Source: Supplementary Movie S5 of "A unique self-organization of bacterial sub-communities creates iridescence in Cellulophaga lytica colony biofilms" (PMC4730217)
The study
The authors examine colony biofilms of the marine gliding bacterium Cellulophaga lytica, already known to be iridescent, using optical microscopy, spectrophotometry, electron microscopy, image analysis and optical modelling, to look for the physical cause of the iridescence.

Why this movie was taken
It is part of the description of how the colonies look under different lighting. Strain CECT 8139 was streaked on cytophaga agar (CYT) and grown for 24 h at 25 °C. It is viewed in reflected light (epi-illumination) with a Keyence digital microscope at x100, with a lens ring and the camera at 90° to the plate. The ring is moved from right to left during filming, so that illumination goes continuously from high to low incidence angles; the plate is not described as rotating. No stain or fluorescent marker is described; the colours are those of light coming from the colony. Single view; no scale bar or clock is seen in the first and last frames, and the frame interval is not stated. A similar movie (S4) shows colonies on marine agar; this file is identified by its caption.

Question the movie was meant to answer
What effect, if any, does the angle of illumination have on the appearance of the colony?

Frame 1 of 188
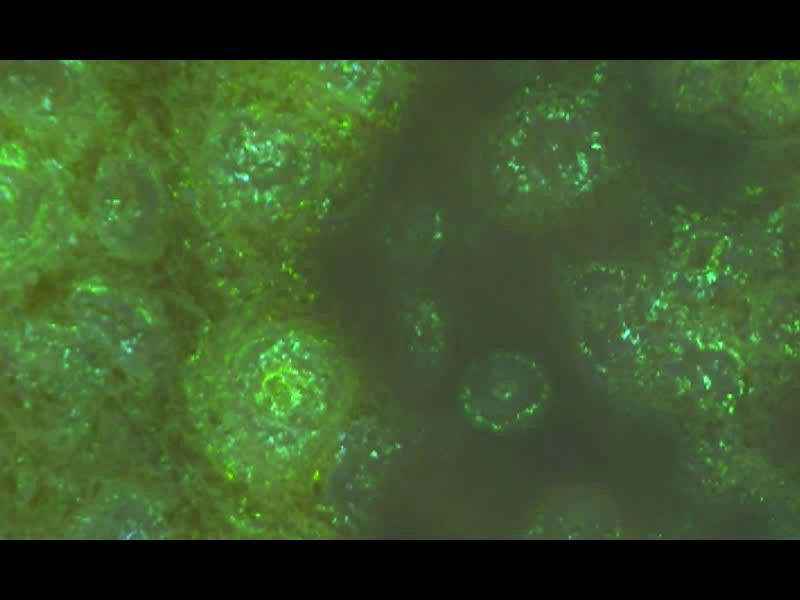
This is a 24-hour colony biofilm of Cellulophaga lytica, in which gliding rod-shaped cells grow and spread over agar. In related flavobacteria, gliding relies on adhesins carried along the cell surface, and it lets neighbouring rods align and pack closely. If packing becomes regular at a spacing near the wavelength of light, the cell population itself can act as a reflector, returning selected wavelengths in selected directions. C. lytica also makes yellow carotenoids, but absorption by a pigment should change hue little with lighting angle. Lowering the angle of incidence therefore tests whether colour depends on geometry, while the colony itself should barely grow during a short sweep.

At this high-angle start the biofilm is uneven. Cells have built rounded mounds, several with concentric zones, joined by a denser, grainy lawn on one side. Many tiny patches return bright light, mostly of mid-visible wavelengths with some shorter, and they cluster on mound centres and rims. That patchiness suggests small domains that differ in order or tilt, although individual cells are not resolved. The dim area between the mounds may hold few cells, or cells whose arrangement sends light away from the camera. One frame cannot separate these.

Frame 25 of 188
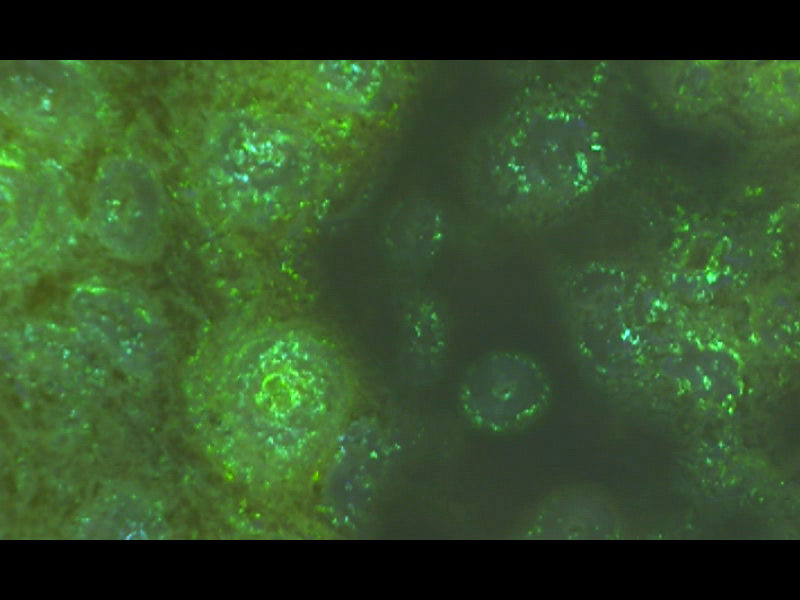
The colony's architecture holds still while the lighting begins to shift: every mound, ring and reflecting patch keeps its place, so growth or gliding contributes nothing visible here. The ordered domains also keep nearly the same hue and brightness, including those on the zoned mound and along the rim of the small isolated one. Either the angle has changed little so far, or each domain reflects over a fairly wide range of angles, as imperfectly aligned cell packing would.

What does change, slowly and steadily, is the diffuse light from between the mounds, which dims and loses some of its longer-wavelength tint, leaving the small mounds' outlines clearer. Probably this region, whether thin biofilm or nearly bare agar, scatters light without the selective reflection of the patches, and it is now receiving or returning less of it. The fall is too slight to show angle-dependent colour, and does not yet separate structural reflection from ordinary shading.

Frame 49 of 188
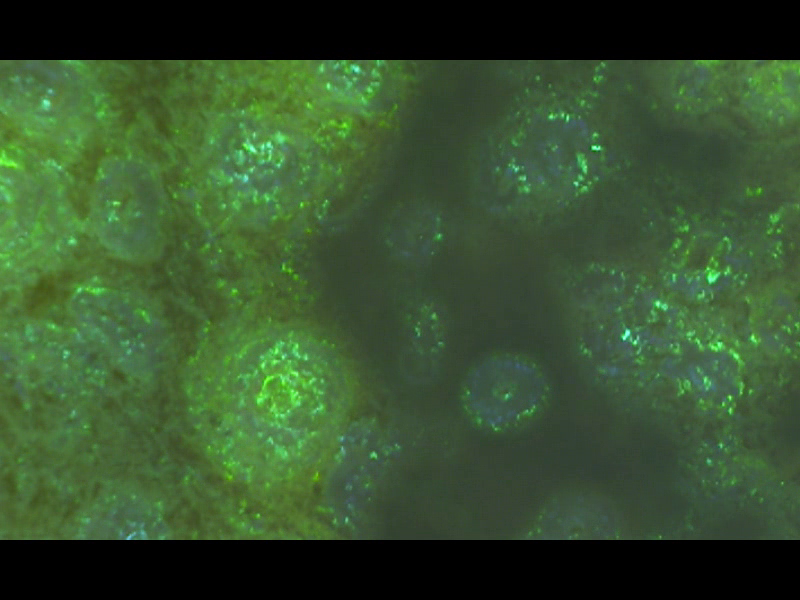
The colony's cell domains now begin to respond to the lighting sweep, and they do so together. Mid-wavelength patches lose about a sixth of their contrast everywhere, on the large zoned mound as much as on the clustered mounds and only slightly more on the small isolated one. At the same time faint short-wavelength light appears. The isolated mound shows it best: a weak short-wavelength arc forms just inside its rim patches, and the clustered mounds opposite the lawn gain similar faint patches. The zoned mound gains too little to see, probably because few of its domains return short wavelengths toward the camera.

No mound or patch moves, so gliding and growth are unlikely causes, and a carotenoid filter alone would not dim some patches while brightening others beside them. Probably, as the angle changes, domains with one spacing or tilt start to leave the reflecting condition while others enter it. Ordinary scattering from thin biofilm could still add some short-wavelength haze. The area between mounds has stopped dimming and looks slightly paler, so failing light does not explain the fading patches.

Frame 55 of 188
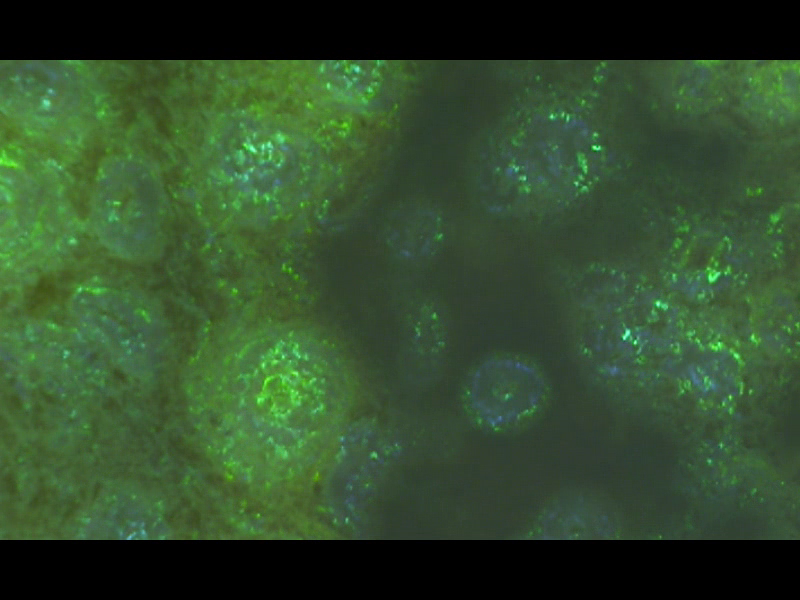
The ordered cell domains continue the exchange of mid for shorter wavelengths, and its spatial organisation becomes plain. In the small isolated mound, the faint short-wavelength arc extends into a partial ring just inside the rim, while the mid-wavelength patches at the edge persist, dimmer. Similar short-wavelength patches strengthen slightly in the clustered mounds opposite the lawn. The ring does not overlie the rim patches, so different cells are reflecting the two wavelengths. A ring is what one would expect if cells near the edge share a similar slope or layer thickness, so that they meet the reflecting condition together, but cell packing is not resolved here.

The mid-wavelength patches of the lawn and the large zoned mound lose contrast in the same proportion as those elsewhere, about a seventh, although the zoned mound's central ring is still plain. Its domains therefore share the response to angle; what it lacks is bright short-wavelength domains. Everything stays in place, so changing light, not gliding, remains the likely cause. The diffuse light from the lawn and between the mounds falls by only about 7%, so general dimming can explain only part of the fading, and none of the new ring.

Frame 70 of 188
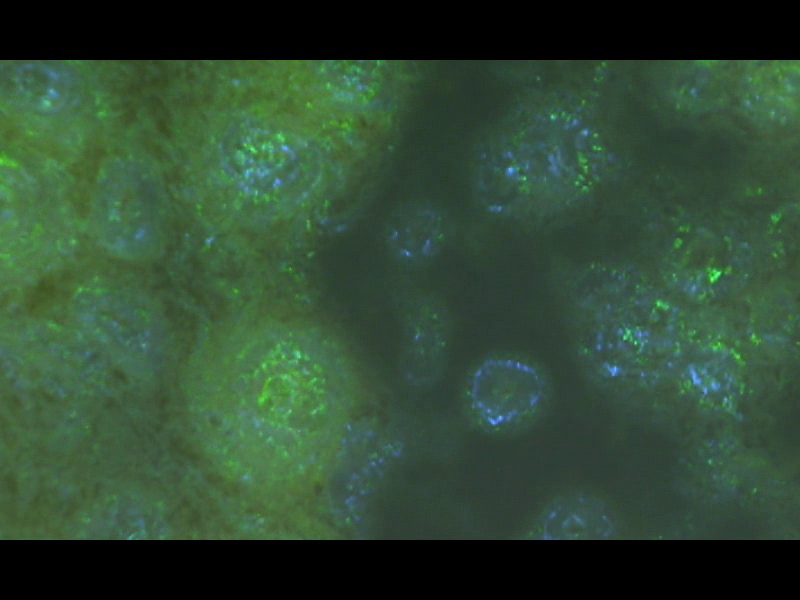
The cell domains now pass the midpoint of their response: mid-wavelength patches lose about half of their remaining contrast while short-wavelength ones more than double in brightness, so weaker illumination alone cannot explain it. The space between mounds dims further and then begins to recover before the interval ends, while the patches keep fading. In the small isolated mound the partial ring brightens and almost closes, fastest toward the end of the interval, as its mid-wavelength rim patches fade. Short-wavelength patches also grow in the clustered mounds and in mounds embedded in the lawn. The zoned mound loses contrast in step with the rest, although its fading centre still looks mid-wavelength because few short-wavelength domains replace it.

In one oval lawn mound, a short-wavelength patch lights up near the edge while the mid-wavelength ones at its centre weaken in place. At the lawn's edge, a few patches that were dark before light up at mid wavelengths as older ones nearby fade. That looks like different domains entering and leaving their reflecting condition, not each sliding through colours. Positions remain fixed, so cells need not rearrange; periodic packing is still inferred.

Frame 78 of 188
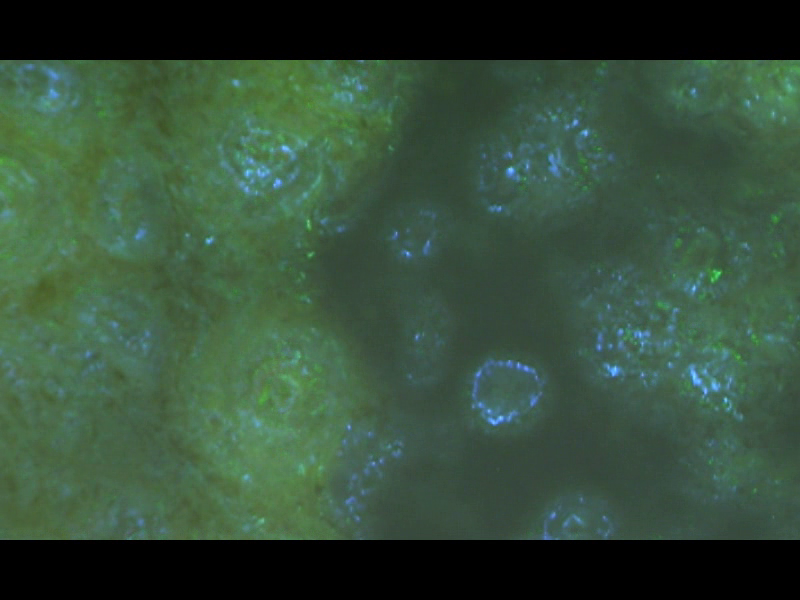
The colony's mid-wavelength domains nearly finish switching off, in every region together: about three quarters of the patch contrast left at the start of the interval is lost on the zoned mound, the clustered mounds and the lawn alike. The zoned mound makes the loss most obvious, because its central ring fades to a faint trace and only weak short-wavelength specks appear on its flanks. Its domains keep the same timing as the rest, so it probably holds few domains tilted or spaced to return short wavelengths under this lighting.

Elsewhere short-wavelength domains brighten further, by about 40%, and the isolated mound's ring becomes nearly continuous. The space between mounds also grows paler, so failing light cannot explain the losses. A few of the original mid-wavelength patches survive among the clustered mounds, and the newly lit ones at the lawn's edge brighten further, as expected if domains vary locally.

Nothing moves. Neighbouring domains gaining and losing light in opposite directions fits interference from locally ordered cells better than pigment, but choosing between grating-like and layered order needs the actual angles.

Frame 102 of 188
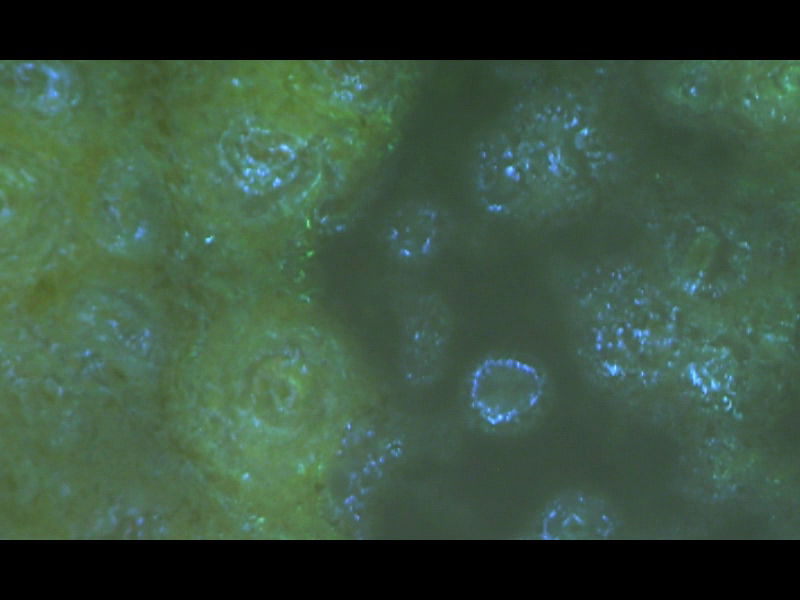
The last of the original mid-wavelength domains switch off early in the interval, including the brightest patch beside the dull-centred mound, and they are gone by about frame 84. The short-wavelength domains keep their places and brighten by a further third or so, levelling off near frame 90, after which the colony holds nearly steady. Loss and gain in neighbouring domains fits some leaving and others entering a fairly narrow reflecting condition, not failing light or cell movement. The plateau may mean that the lighting ring slowed, or that the remaining domains accept a wide range of angles.

The zoned mound loses its last bright mid-wavelength specks, yet its concentric zones stay visible as pale, diffuse relief, so the mound's shape is separable from its iridescence. Diffuse light from the lawn and between the mounds rises slightly, with no clear shift toward either end of the spectrum, so it gives no separate sign of carotenoid. The patches that lit up at mid wavelengths along the lawn's edge stay bright, unlike the originals, which suggests cells there are tilted or spaced differently.

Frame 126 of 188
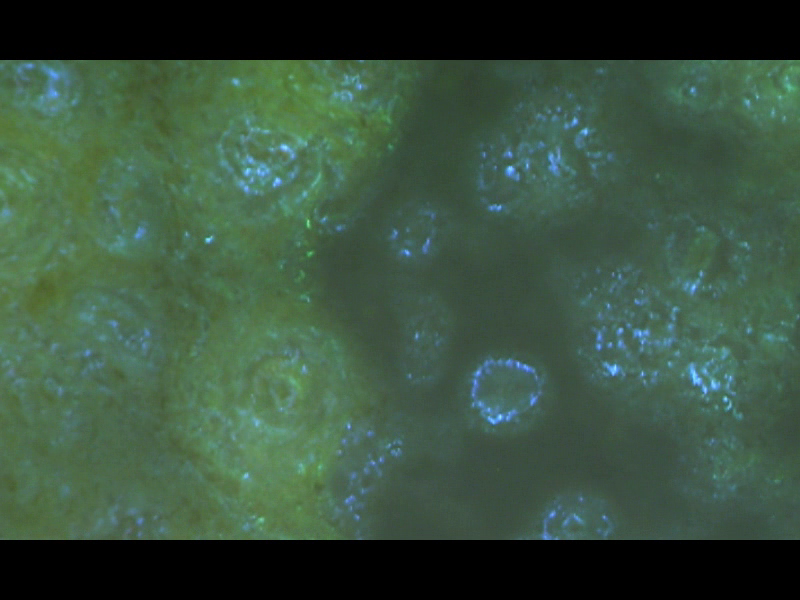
The colony did not visibly change over this interval. The isolated mound's short-wavelength ring, the speckled domains of the clustered mounds and the few mid-wavelength patches along the lawn's edge all keep their places, hue and brightness to within small fluctuations.

The plateau helps separate the two explanations offered earlier. Diffuse light from the lawn and from between the mounds has also stopped drifting, and a wide angular acceptance of the ordered domains would not by itself hold that scattered light steady. More probably the lighting ring has nearly stopped, though its position is not visible.

If so, this stretch acts as a built-in control: under near-constant lighting, the cell population shows no colour drift of its own from gliding, drying or growth, so the earlier switches in colour are better credited to the changing angle. The stillness says nothing new about how the cells are packed.

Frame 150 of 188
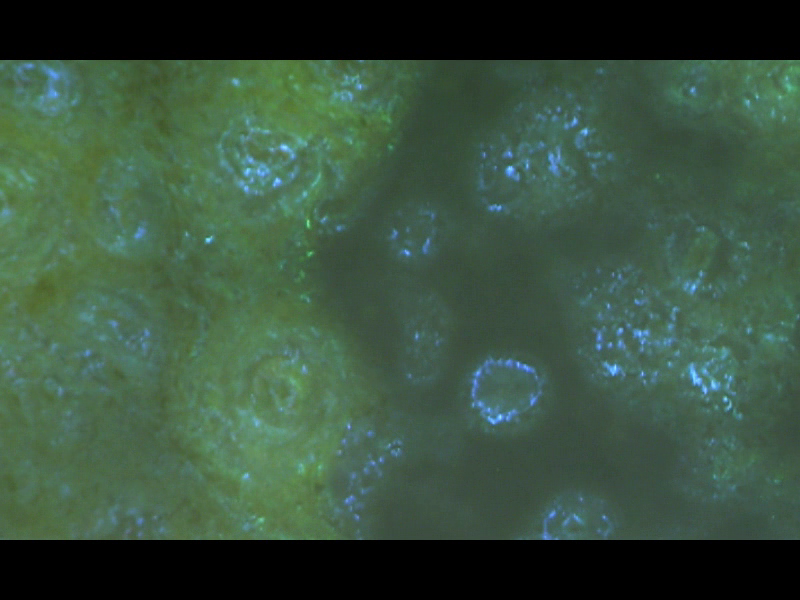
The colony again did not visibly change: its short-wavelength domains, the pale relief of the zoned mound, the mid-wavelength patches on the lawn's edge and the diffuse light from the lawn all stay within frame-to-frame flicker.

The longer plateau strengthens the control: no cell movement shows at this scale, and the reflection does not drift on its own under what is probably nearly constant lighting. Because the lighting ring's position is unseen, a range of low angles over which the reflection barely changes remains possible.

The steady view also shows that the isolated mound's ring is a chain of separate bright spots. Its edge is therefore probably made of many small domains sharing a similar slope or spacing, not one continuous ordered sheet, though uneven surface relief could also break up the reflection.

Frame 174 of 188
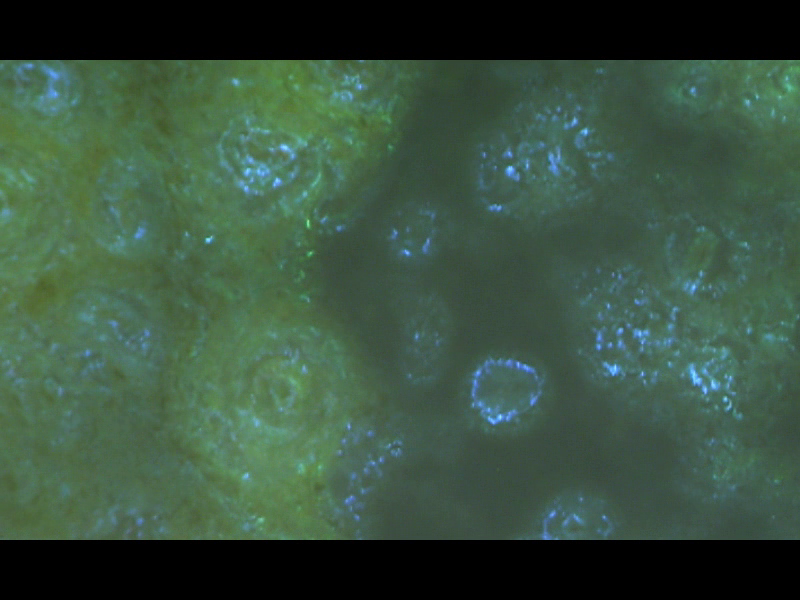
The colony did not visibly change. The isolated mound's chain of short-wavelength domains, the speckles of the clustered mounds, the pale zones of the large mound and the mid-wavelength patches along the lawn's edge all stay the same within flicker.

The cells therefore hold a stable mixed state: most bright domains return short wavelengths, while a minority return mid wavelengths under what is probably the same low-angle light. Few of that minority were bright when the movie began, so they are not leftovers from the first lighting state. Their lasting difference points to local variation in spacing or tilt, though neither can be measured here.

The control I drew from this plateau needs a limit: with no frame interval given, it rules out drift from gliding, drying or growth only over this short, unknown time, not slower reorganisation of the biofilm.

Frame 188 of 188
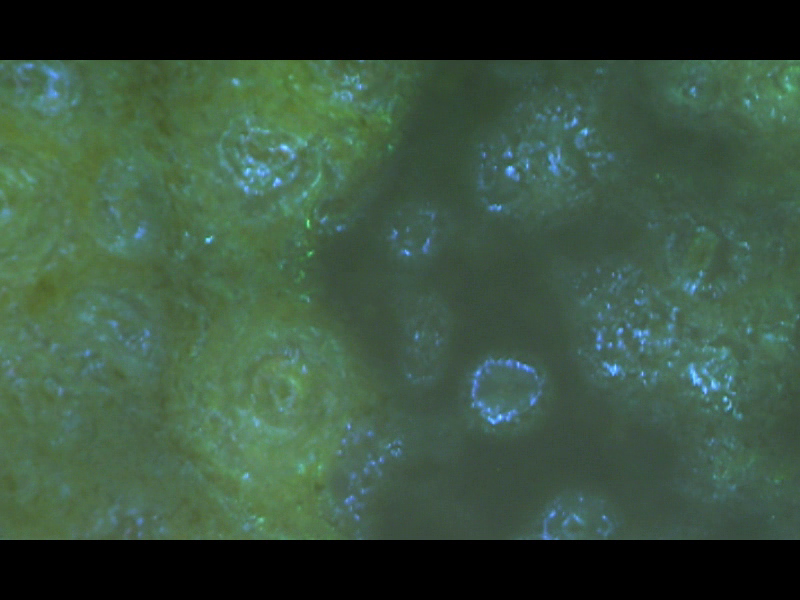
The colony did not visibly change before the movie ended. The isolated mound's chain of short-wavelength domains, the speckled clustered mounds and the few mid-wavelength patches on the lawn's edge keep their hue and place to within flicker.

Across the whole sweep, then, the cell population's colour depended on illumination angle while its architecture stayed fixed. The change was an exchange of domains: patches bright at the start went dark without turning to shorter wavelengths, and mostly different patches lit up, overlapping the first set no more than chance allows. All regions made the exchange over the same stretch. That fits structural colour from locally ordered cells at many tilts or spacings, with any carotenoid colouring mainly the diffuse background.

The direction of the shift is only a weak guide to mechanism. Seen from above, grating-like order would return shorter wavelengths as light comes closer to vertical, and stacked layers as it comes closer to grazing. In a related Flavobacterium, angle-resolved scattering follows a grating relation, spread by variously tilted domains (PMC7276552). Here the caption leaves the angle convention open, no single domain is seen sliding in hue, and the packing itself remains unresolved.

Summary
C. lytica grows as a colony biofilm of gliding rods. Where cells pack regularly in small domains, they can act as a reflector whose colour depends on lighting and viewing geometry; here that packing is inferred, not resolved. Times are frame numbers, since no interval is given. At frame 1, under high-angle light, bright domains on the mounds mostly returned mid-visible wavelengths. They held until about frame 35, then faded over the same stretch in every region, the large zoned mound included: to half contrast near frame 67 and to almost nothing by about frame 84. Short-wavelength domains appeared faintly by frame 49, reached half brightness near frame 70 and levelled off near frame 90. The isolated mound had a partial short-wavelength ring by frame 55, nearly continuous by frame 78. The colony then held almost steady to frame 188, probably because the light had nearly stopped moving. The mounds never visibly moved, so optical geometry, not gliding or growth, best explains the change.

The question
Illumination angle strongly affects the colony's appearance: as incidence goes from high to low, the colony's bright light shifts from mid to shorter wavelengths. It does so mostly by exchanging one set of domains for another. Early patches go dark without turning to shorter wavelengths, and the patches that light up overlap them no more than chance allows. Frames 25, 55, 70 and 90 show this best; frames 150 and 188 show the new state holding without drift. The movie answers clearly that there is an effect, and its overall direction in this field. In the companion movie on marine agar, most patches also shift to shorter wavelengths, but the colony margin shifts to longer ones, so the direction is not universal. How colour depends on angle is only partly answered, because the lighting position is never shown and the sweep is not reversed. The shared timing probably reflects the lamp, and a blend from one lighting direction into another could look similar. The result supports structural colour over pigment alone, but cannot choose between grating-like and layered order.

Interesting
The isolated mound's short-wavelength ring (frame 78) lies inside the rim patches bright at frame 1. Different cells, at a different slope or height, probably entered the reflecting condition. I am confident of the offset, less of its cause. Surface profilometry registered to stepped-angle images would test it.

The zoned mound loses its bright domains in step with the rest, yet gains only weak short-wavelength specks, while its concentric zones remain visible. Its cells may differ in spacing, tilt or degree of order, perhaps with colony age or thickness. The imbalance is clear; the cause is a guess. Local angle-resolved spectra followed by electron microscopy of the same mounds would test it.

A few patches at the lawn's edge, dark at the start, light up at mid wavelengths between about frames 55 and 80 and stay bright to frame 188, while most other new patches are short-wavelength. Cells at this boundary may be tilted or spaced differently, perhaps where populations meet. Their late appearance is clear, the explanation speculative. Rotating the plate under fixed light would test tilt and in-plane orientation; sectioning there would test spacing.

